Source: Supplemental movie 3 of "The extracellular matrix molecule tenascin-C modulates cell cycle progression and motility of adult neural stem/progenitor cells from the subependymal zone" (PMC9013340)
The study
The authors isolate adult neural stem/progenitor cells from the subependymal zone of the lateral ventricles of 9–11-week-old mice, wild type or lacking the extracellular matrix glycoprotein tenascin-C (Tnc-/-). They film them on different coatings to test how tenascin-C and laminin-1 influence their behaviour.

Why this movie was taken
It is one of four example movies of different genotype and coating combinations. This one should be Tnc-/- cells on poly-D-lysine plus laminin-1, in medium without added growth factors; the file itself carries no label, so the condition is not fully certain. Single-panel phase contrast, no fluorescent marker; cell edges may have bright halos. Recordings were taken every 5 min for up to 6 days, but the file has only about 285 distinct frames, so the interval between frames and the part of the recording covered are not known. No clock or scale bar is printed.

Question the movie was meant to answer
How do Tnc-/- cells and any progeny behave on laminin-1, in division, shape, movement and attachment to the substrate?

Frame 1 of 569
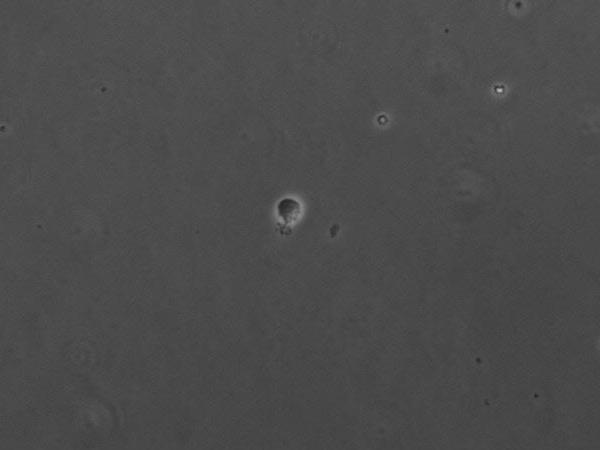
A single cell taken from the adult mouse subependymal zone sits alone, so anything it produces here should be traceable as one lineage. In the brain, astrocyte-like stem cells of this niche give rise to fast-dividing progenitors and then migrating neuroblasts, within a matrix that includes tenascin-C and laminins. This cell is probably Tnc-/-, so neither it nor its progeny could make tenascin-C. Poly-D-lysine would hold it by charge alone, whereas laminin-1 offers ligands for receptors such as α6β1 integrin and dystroglycan, which in other cells link matrix to actin and support spreading and migration. Without added EGF or FGF2, growth and division would depend largely on the cell's own program, signals it makes itself and the substrate. The movie therefore asks whether laminin-1 alone supports attachment, movement and division.

For now the cell is compact and barely spread: its rounded body keeps a bright phase halo, and it has no clear process or broad lamella. A granular cluster at one edge could be a small adhesive protrusion, blebs or stuck debris from dissociation. The cell's identity and viability can't be judged from one frame, and the scattered small particles are probably debris or cell remnants.

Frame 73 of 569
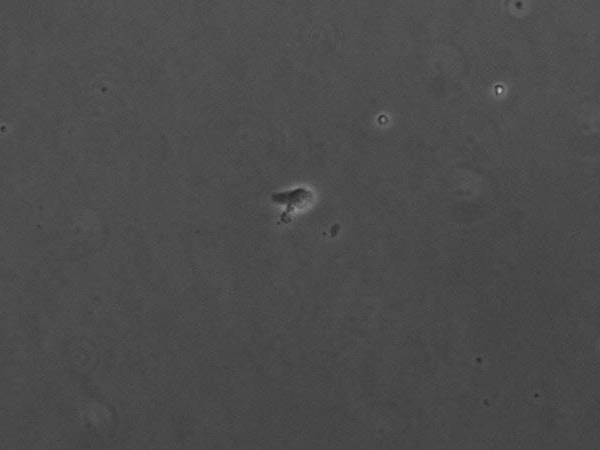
The cell is alive and probing its substrate: it extends and withdraws short protrusions in changing directions without committing to one front. The body first draws out to a point opposite the granular cluster, then sends a tapered tip sideways. That tip gives way to a rounded edge, and a blunt, dark protrusion now extends from the opposite side. Such reversals probably reflect local actin assembly pushing the membrane out, with adhesions too weak or short-lived to hold a leading edge. Laminin-binding integrins could provide these contacts, but poly-D-lysine may contribute and the movie cannot separate them.

The cell has shifted by less than about one body length and stays compact, so this is remodelling more than migration. The granular cluster persists on a short stalk and moves slightly with the cell, which makes transient blebs unlikely and favours attached debris or a retained cell fragment, perhaps acting as a partial tether. There is no division yet.

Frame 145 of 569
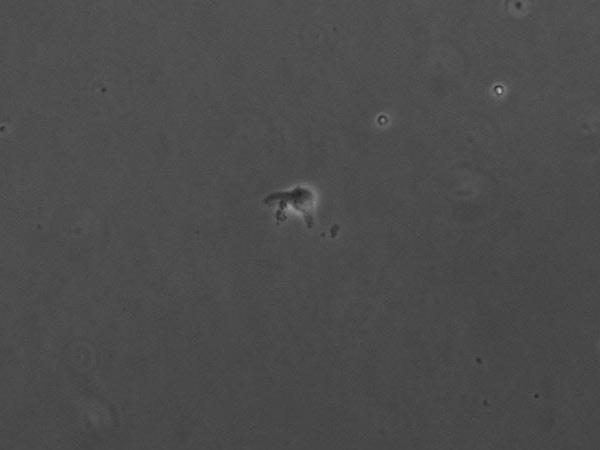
The cell has moved from transient probing to holding two processes at once. The blunt protrusion persists and slowly lengthens into a slimmer arm, while a second, narrow process emerges early from the opposite end of the body. It then stays, alternately broadening and narrowing at its base and ending slightly longer. This weakens the earlier idea that adhesions are too short-lived to hold a leading edge: at least some contacts now seem to last.

The cell margin curves inward between the two arms, as in other cells where actomyosin tension pulls between anchored tips. Opposing pulls could explain why the body remodels but barely travels. Microtubules may be entering and stabilising the arms, though phase contrast cannot show this. Laminin receptors probably contribute to the grip, but the movie cannot separate them from poly-D-lysine. The body remains thick and undivided, and its shape alone doesn't reveal whether it is a progenitor or differentiating. The granular cluster stays attached between the arms.

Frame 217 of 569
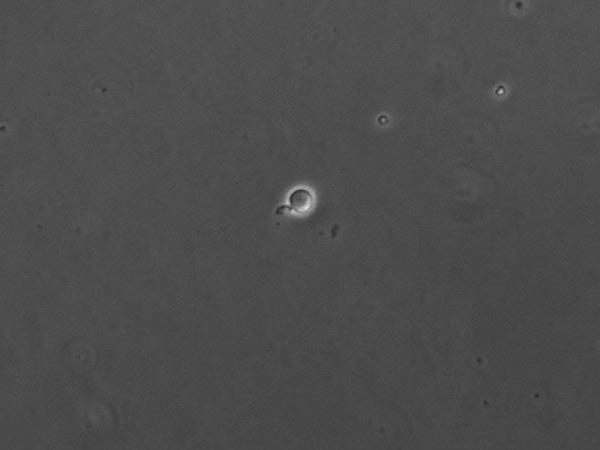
The cell has probably entered mitosis. It first spreads further: both arms lengthen, one reaches a small particle fixed to the substrate and later bends past it, and a third, thin, curving process grows from the opposite side, leaving a small, taut body between three arms. This strengthens the case for lasting, tension-bearing contacts. Then, much faster than they grew, all three arms are lost within about three frames and the cell becomes a smooth sphere with a bright halo, showing that it is now thick and barely spread.

In other animal cells, CDK1 activity at mitotic entry dismantles most adhesions, while RhoA-driven cortical actomyosin and osmotic pressure round the cell, making room for the spindle. The smooth outline, unchanged position and absence of blebbing or fragmentation favour this over apoptosis, but simple detachment or stress retraction remains possible. No chromosomes or cleavage furrow are visible, so two daughters would be the test. The fixed particle stays in place when the arm withdraws, whereas the granular cluster stays attached to the cell through the rounding, so neither behaves like the retractable arms.

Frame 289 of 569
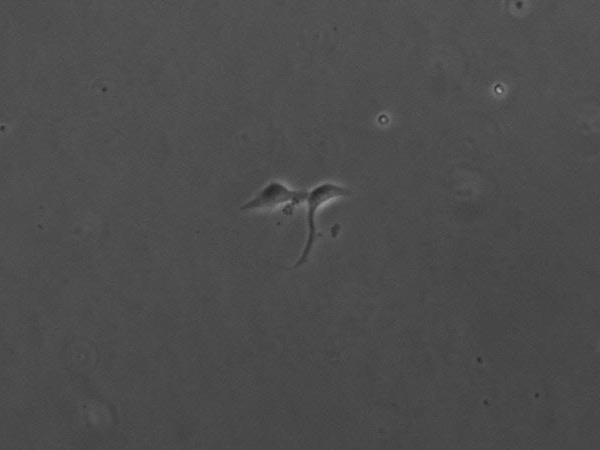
The cell has divided, so the rounding was mitotic rather than detachment or stress retraction: almost at once the sphere cleaves into two rounded halves of broadly similar size, which still touch. Both daughters respread within two or three frames, far faster than their mother first spread, and they mostly do so along her former arms. One fills her broad arm, while the other regrows the curved arm and the arm that touched the fixed particle, meeting that particle again. About four fifths of the old arm length is soon reoccupied. In other cells, mitotic exit lowers CDK1 activity and daughters respread along retraction fibres that keep a memory of the mother's outline (PMC7614879); that is probable here, though no fibres are resolved.

Later remodelling is slower. One daughter changes from a long, flat strip to a shorter spindle with a thicker body, while its sister keeps a short arm and gradually lengthens and thickens the other. The shapes differ, but this doesn't show different fates. The daughters stay close together, perhaps through cell adhesion or a lingering midbody bridge, and barely migrate. Division without added growth factors doesn't prove that laminin-1 triggered it, since the mother may already have been cycling.

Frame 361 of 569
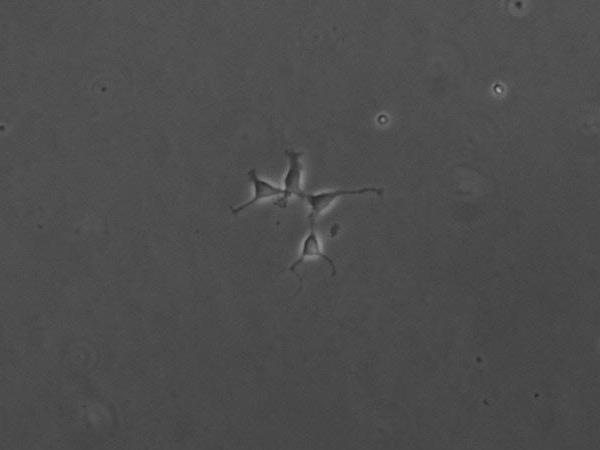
Both daughters have divided almost in step, turning one founder into a four-cell clone. They first extend further: one adds a small fork and then a long, branched process, while its sister's long arm hooks and grows. Both then abruptly lose their arms. The sister with the hooked arm rounds and cleaves first, while the other is still a single larger sphere that cleaves only about three frames later. Soon all four granddaughters are spread.

This whole cycle took place in culture and lasted about 130 frames, shorter than the founder's wait of nearly 220 frames. That weakens the idea that we saw only a leftover division and supports a cycling progenitor, with near-synchrony probably reflecting inherited regulators. Without a clock, the cycle can't be called fast, and it still doesn't show that laminin-1 is the mitogen.

The new cells spread largely along their mothers' former arms, including the hooked one, which supports guidance by retraction fibres or retained adhesion sites, though neither is resolved. One granddaughter is already leaving: its body slides down the regrown hooked arm until it lies about two body lengths from its sister, joined only by a thin link. That link could be a midbody remnant or a process. The other three stay close together around the granular cluster.

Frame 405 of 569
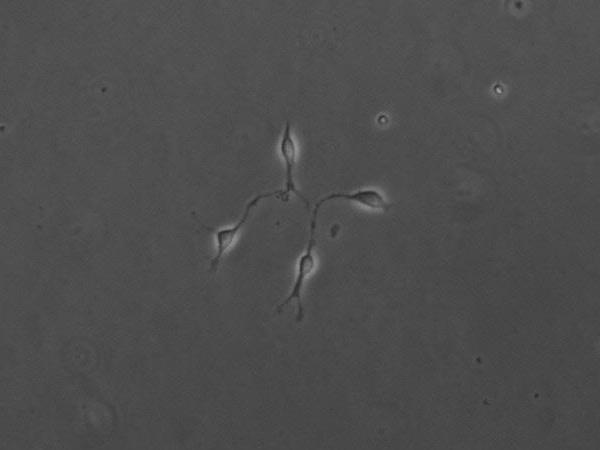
The four granddaughters now move apart, their cell bodies sliding outward along processes laid down first. This is clearest in the cell with the longest arm: its body runs quickly into that arm, leaving a thin trailing process, then stalls as the leading end shortens. The cell beside the granular cluster stays put longer, then advances into its own leading process. In migrating neuroblasts, microtubule motors and actomyosin move the nucleus this way, and something similar is probable here. The shape alone doesn't make these cells neuroblasts.

The lower cell's two arms curl together into a loop, then give way to one long process, suggesting that arms compete for dominance. Links between neighbours thin to near invisibility, then reappear thicker, so they behave as dynamic processes more than as midbody remnants. Mutual repulsion could drive the dispersal, but the renewed contacts argue against simple avoidance. The granular cluster stays behind at the centre as the bodies leave, probably stuck to the substrate, though processes still touch it. No cell divides.

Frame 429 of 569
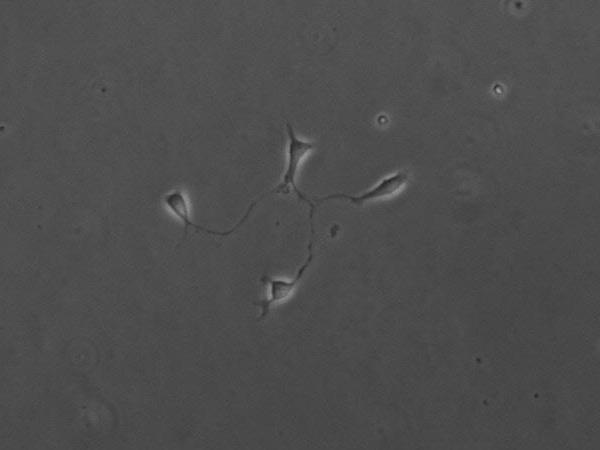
The granddaughters keep dispersing, but they now steer with short, broad fronts instead of sliding into long leading processes, so the earlier picture of bodies following pre-laid arms no longer covers all their movement. The cell farthest out loses its downward process, spreads a fan on another side, heads away from the clone, then turns upward. The lower cell gives up its fork, tries side arms and shifts its body sideways. Local actin-driven protrusion, probably Rac-dependent, could pick each new front. The upper cell grows a second front at an angle to the first and barely advances, perhaps held between them.

All four keep long rear processes reaching toward the clone's centre. The farthest cell's thins as it lengthens and stays curved along the route taken, which suggests that it adheres to the substrate; a freely stretched tether would straighten. Rear release thus seems to lag behind front advance. The contacts at the centre persist, but whether the processes truly join isn't resolved. No cell divides.

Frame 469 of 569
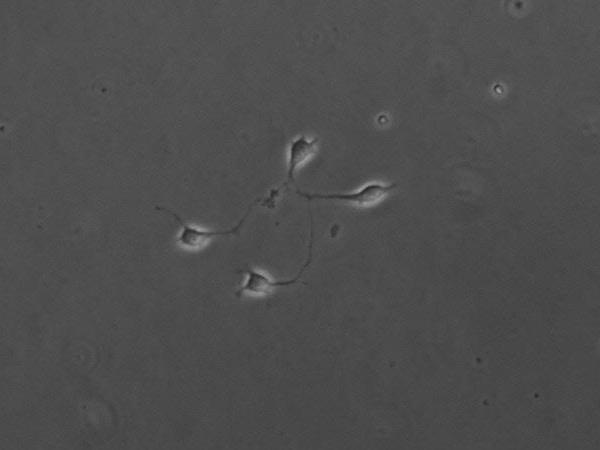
The granddaughters' dispersal now ends and partly reverses, as they redirect around their tethers. The farthest cell first backs outward by more than another body length, its tether still attached. It then briefly rounds, sends out a new process beside that tether and slides back inward by about two body lengths, leaving a thin thread outside. It next broadens into two fronts and shifts sideways toward the lower cell, ending with one thin outer arm and a thicker inner one. The cell on the opposite flank tries a fork and side branches, then slips back toward the centre as its inner process thickens. This suggests that rear processes can regain dominance or contract, probably through actomyosin, and aren't just slowly released tails. The lower cell grows a long side arm while its downward one shrinks, but the new arm shortens in turn as the body advances that way.

The granular cluster stays with the upper cell's base until the end, then shifts toward the farthest cell as that cell's inner process thickens. This corrects my idea that it is stuck to the substrate: a process probably pulls it, though release by the upper cell could contribute. No cell divides.

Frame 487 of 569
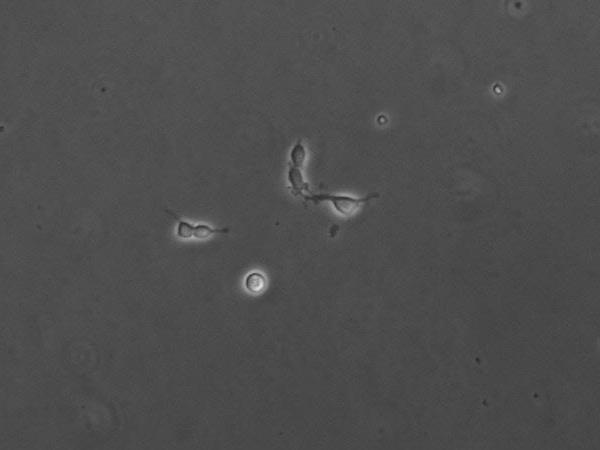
The clone has begun a third round of division, growing from four cells to six: progeny lacking added growth factors still cycle, which strengthens the case for amplifying progenitors. The upper cell loses its front, rounds and splits into two similar daughters. The farthest cell follows, becoming a sphere, then a touching pair that soon respreads. The lower cell, whose long process has already withdrawn from the centre, is now a smooth sphere, probably in mitosis but not yet divided. The staggered order suggests that inherited timing is drifting. The fourth cell stays spread and slides toward the upper pair along its inner process; it may divide late or have left the cycle.

Both new pairs lie roughly along their mothers' former process axes. In other cells, retraction fibres help orient the spindle, so adhesion memory may do so here.

The granular cluster snaps back to the upper cell as it rounds, so that cell had not released it, as I suggested earlier. Rounding therefore also breaks or weakens links across the centre.

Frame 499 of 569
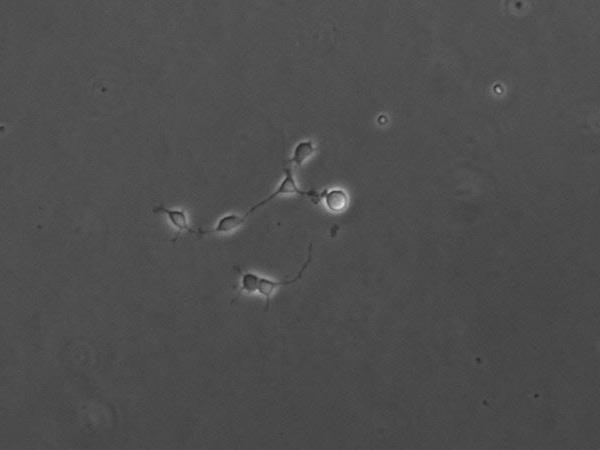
The third round of division is nearly complete. The lower cell splits into two daughters, confirming its mitosis and making seven cells. The fourth cell then withdraws its outer process and becomes a bright sphere, so it is probably dividing late and hasn't left the cycle. Its split isn't yet visible.

The new daughters switch quickly from cytokinesis to outgrowth. In the farthest pair, the inner daughter regrows a process along its mother's curved path toward the centre and its body follows, leaving only a thin link to its sister. One upper daughter turns away from the fourth cell and grows a process the other way, and the two tips meet between the families. The joined line looks taut and its upper cell becomes triangular, suggesting adhesion and shared tension; fusion can't be judged. Attraction, chance or leftover adhesion tracks could explain the meeting. The lower pair stays together, though one daughter sends a long process toward the centre along its mother's former curve. Such retracing of curved paths adds to the case for adhesion memory.

The granular cluster passes from the upper daughter to the fourth cell while that cell is still spread and has slid against it. It stays behind when the upper daughter turns away, and only then does the fourth cell round, so rounding didn't start the transfer; release by one partner and grip by the other are more likely.

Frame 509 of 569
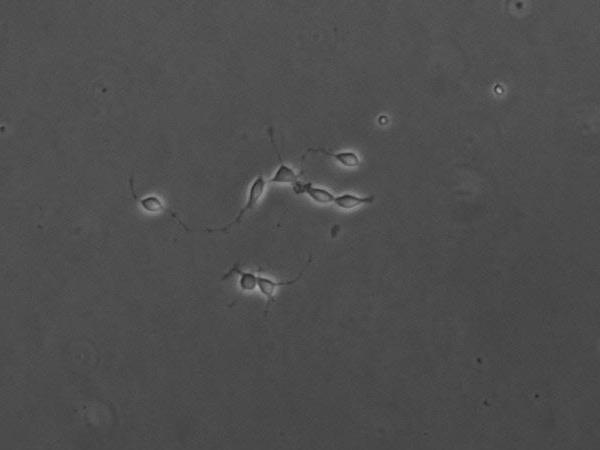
The third round of division is complete: the fourth cell has split into two similar daughters, confirming its late mitosis and bringing the clone to eight. All four granddaughters therefore divided, so none left the cycle at that stage. The new pair lies in line with its mother's inner process and quickly elongates, adding weight to adhesion memory as a guide for division axis and respreading.

Sisters now separate to different degrees. In the farthest pair, the outer daughter moves outward while its sister thins its link to the upper family, turns, then advances until it lies against the upper cell, probably using traction along that contact. The sisters' remaining link is thin, beaded and curved, suggesting substrate adhesion more than a taut tether. The upper sisters also part, and the inner one sends out a new process. The lower pair remodels its arms but stays together.

The granular cluster moves back toward the upper cell as the new pair spreads, fitting renewed pulling through links at the centre.

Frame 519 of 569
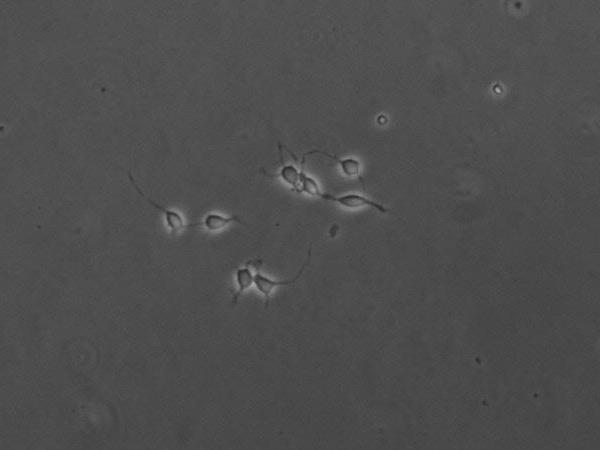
The farthest pair switches from separating to reuniting. The inner daughter loses its broad contact with the upper cell, which narrows from a triangle as the contact opens, supporting tension there. The daughter first lingers, then quickly reverses along the beaded link to its sister, trailing a long process that forks and shortens. Its body follows the link's curve while the outer sister moves inward to meet it, leaving them a short gap apart. This favours a substrate-attached track, with actomyosin contraction probably shortening it; recoil alone would straighten it. The contact with the upper family was therefore reversible, not a stable junction.

Meanwhile, the upper cell and the fourth family's inner daughter draw together around the granular cluster, while that daughter's sister elongates outward. Cells from different families can thus pair as closely as sisters, so proximity doesn't simply reflect incomplete separation after division. The lower pair stays joined while one daughter replaces its upper arm with a downward one. No cell divides.

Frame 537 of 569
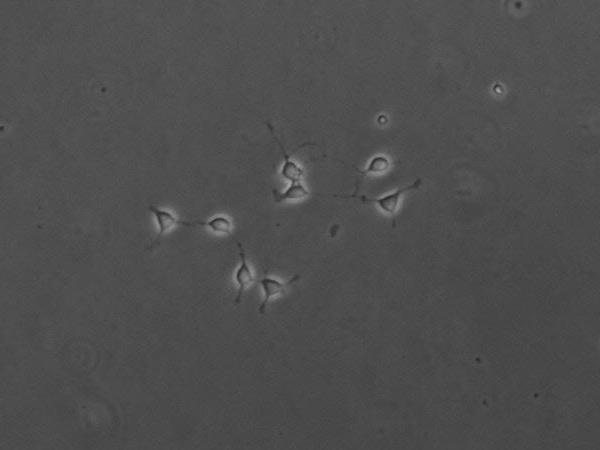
Sisters in two families draw apart while the cross-family pair at the centre holds, so cohesion is selective without following kinship. The fourth family's outer daughter advances behind a broad, forked front, briefly compacts, then spreads into a triangle with new tips. Its link to its sister stretches into a long, beaded thread, as expected when front traction outpaces rear release. The outer upper daughter first swings in and briefly touches that neighbour, then moves away; its arched process thins and a new one reaches toward the neighbour's rear process, though contact is unclear. Meanwhile the inner sisters of these two families stay around the granular cluster, and one swings beneath the other and fans out to the opposite side. Adhesion between them is probable, perhaps through cadherins or NCAM, but the cluster may help hold them.

Late in the interval a second cross-family contact forms. The farthest inner daughter sends a process down as one lower sister reaches up, and their tips meet in a thin, beaded line. That lower sister straightens into a spindle along it and draws slightly away from her own sister, who shortens her long arm, so the new adhesion may carry tension. The farthest pair doesn't close its gap; its link thickens instead, so the reunion stalled. No cell divides.

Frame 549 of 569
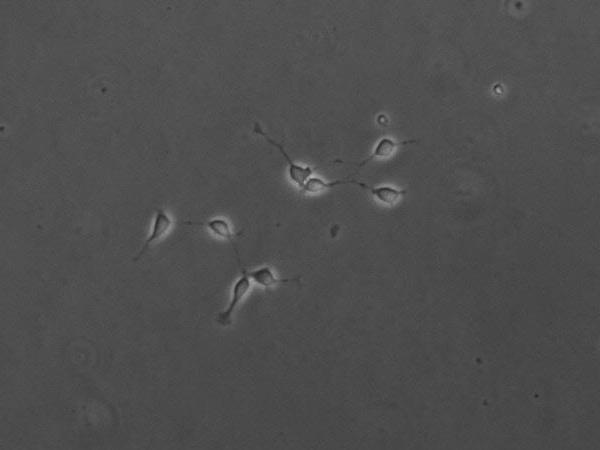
The clone stops spreading and becomes a changing network: cells renew contacts with sisters and with other families, yet barely travel. The contact between the lower spindle and the farthest family's inner daughter first thickens, and the daughter's body swings sharply down toward it. She springs back within a frame, and only later tilts more gently toward the spindle. The contact then persists as a thin line while her sister link fades, thickens and fades again. A brief pull suggests that adhesion at the tip can transmit actomyosin tension but does not yet steer her for long; fusion can't be judged.

The lower sisters touch again, part and rejoin, so the separation I described was temporary. At the centre, the inner fourth-family daughter shifts outward toward her sister without leaving her upper partner. Their link briefly thickens, then shortens and kinks, which favours points of substrate anchorage over one taut tether. The outer sister loses her broad triangular front and stalls. The upper partner's long process ends in a widened tip, probably a growth-cone-like probe, while a new inward process from the pair lasts only briefly. No cell divides.

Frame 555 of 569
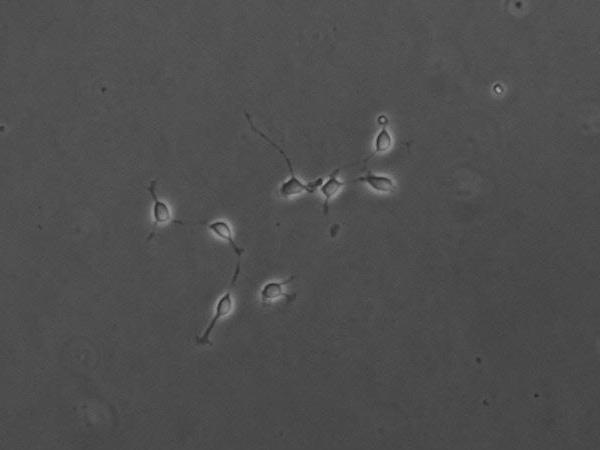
Cells keep trading one attachment for another, and tension across these links now seems to decide which survive. The lower sisters line up and pull in opposite directions behind broad outer fronts. Their link thickens, then becomes a thin straight strand as one sister loses her front, and finally disappears. That sister is left compact with two new fronts facing away, while the spindle's process toward the farthest family thickens and the inner daughter there extends a wide-tipped process to meet it. Opposing traction probably overcame the sisters' adhesion, though active release is possible.

At the centre, the long-lived cross-family pair finally draws apart, still bridged by a short link and the granular cluster. The fourth-family daughter moves toward her sister as their kinked link straightens and shortens, suggesting that its substrate anchors let go and actomyosin contraction took up the slack. She then becomes multipolar. The outer upper daughter drops her outward process and points a new one at a nearby round particle, perhaps by chance. No cell divides.

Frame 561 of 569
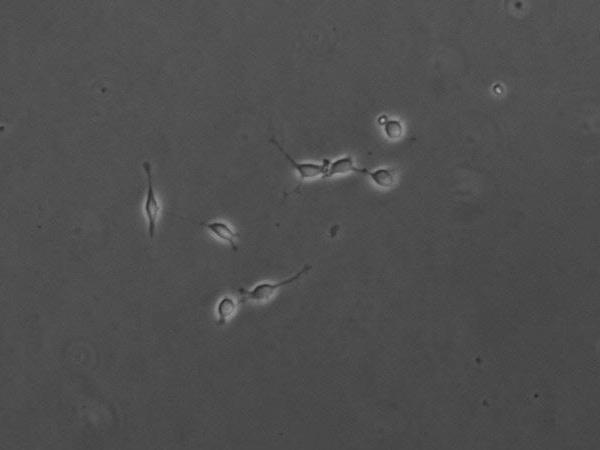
The network keeps reversing its attachments: the lower sisters reconnect, and the central cross-family pair closes again around the granular cluster, so the separations I described earlier were temporary. The lower spindle's link to the farthest family thins and disappears; she then rounds briefly and regrows a short process. That quick recovery favours retraction after lost anchorage over mitosis. Her sister polarises toward the clone's centre, while her rear process reaches back to the rounded cell.

At the centre, the upper partner's long process shortens as her body moves to the fourth-family daughter, suggesting that actomyosin contraction overcomes the weaker adhesions. The outer upper daughter dashes in, flattens against the fourth-family pair, then reverses along a process still reaching the round particle and ends compact beside it. The particle may thus mark a useful anchor, not just a chance target, though attraction is unproven.

The farthest outer daughter becomes a spindle as her sister link fades to a faint trace. No cell divides, leaving eight.

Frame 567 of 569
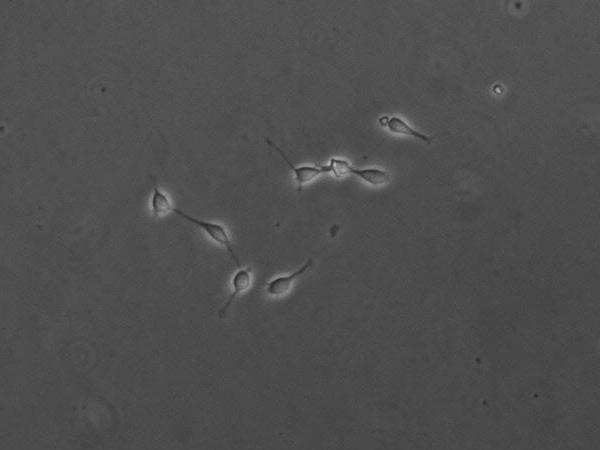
The clone keeps the same eight cells but rewires again, joining three cells from two families into a chain. The farthest inner daughter briefly loses her processes and nearly rounds, then regrows one at each end. She respreads without dividing, so this fits lost anchorage rather than mitosis. Her sister drops a downward process, turns triangular and moves in as their link reforms and thickens. The lower spindle first presses against her own sister, then reaches the inner daughter's other process. Her body moves up that link and her sister contact disappears, suggesting that actomyosin pulling through the new adhesion outcompetes the older one, though active release is possible.

At the centre, the pair presses together, parts, and is bridged again. The fourth-family inner daughter abruptly becomes angular and bright-edged between two neighbours, probably through contraction under opposing pulls; early rounding or stress can't be excluded. The outer upper daughter extends away from the unmoving round particle while still touching it, which supports its role as an anchor.

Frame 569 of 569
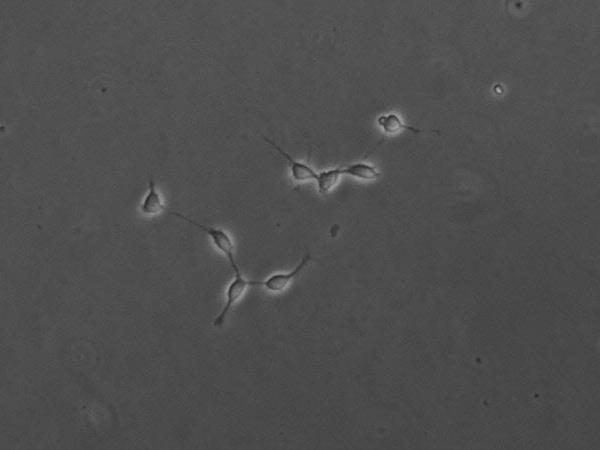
The clone ends as two linked groups plus one cell beside them. The lower spindle keeps her cross-family contact and also regains her sister, who sends a short process that becomes a thin, straight bridge. Four cells now form a chain, so I was too quick to say that the newer adhesion outcompetes the older one: both can coexist. The farthest inner daughter's process toward the spindle thickens after a dark swelling appears on it, probably an advancing growth-cone-like tip, while her own sister link thins.

At the centre, the angular, bright-edged cell turns ragged, then respreads as a darker triangle held between its neighbours, which favours brief contraction over mitosis. The outer upper daughter retracts toward the round particle and nearly rounds, leaving a thin outward thread; lost grip or early mitosis can't be separated.

Three divisions thus gave eight cells, all still attached at the end. Only comparison with other coatings and wild-type cells could assign this behaviour to laminin-1 or missing tenascin-C.

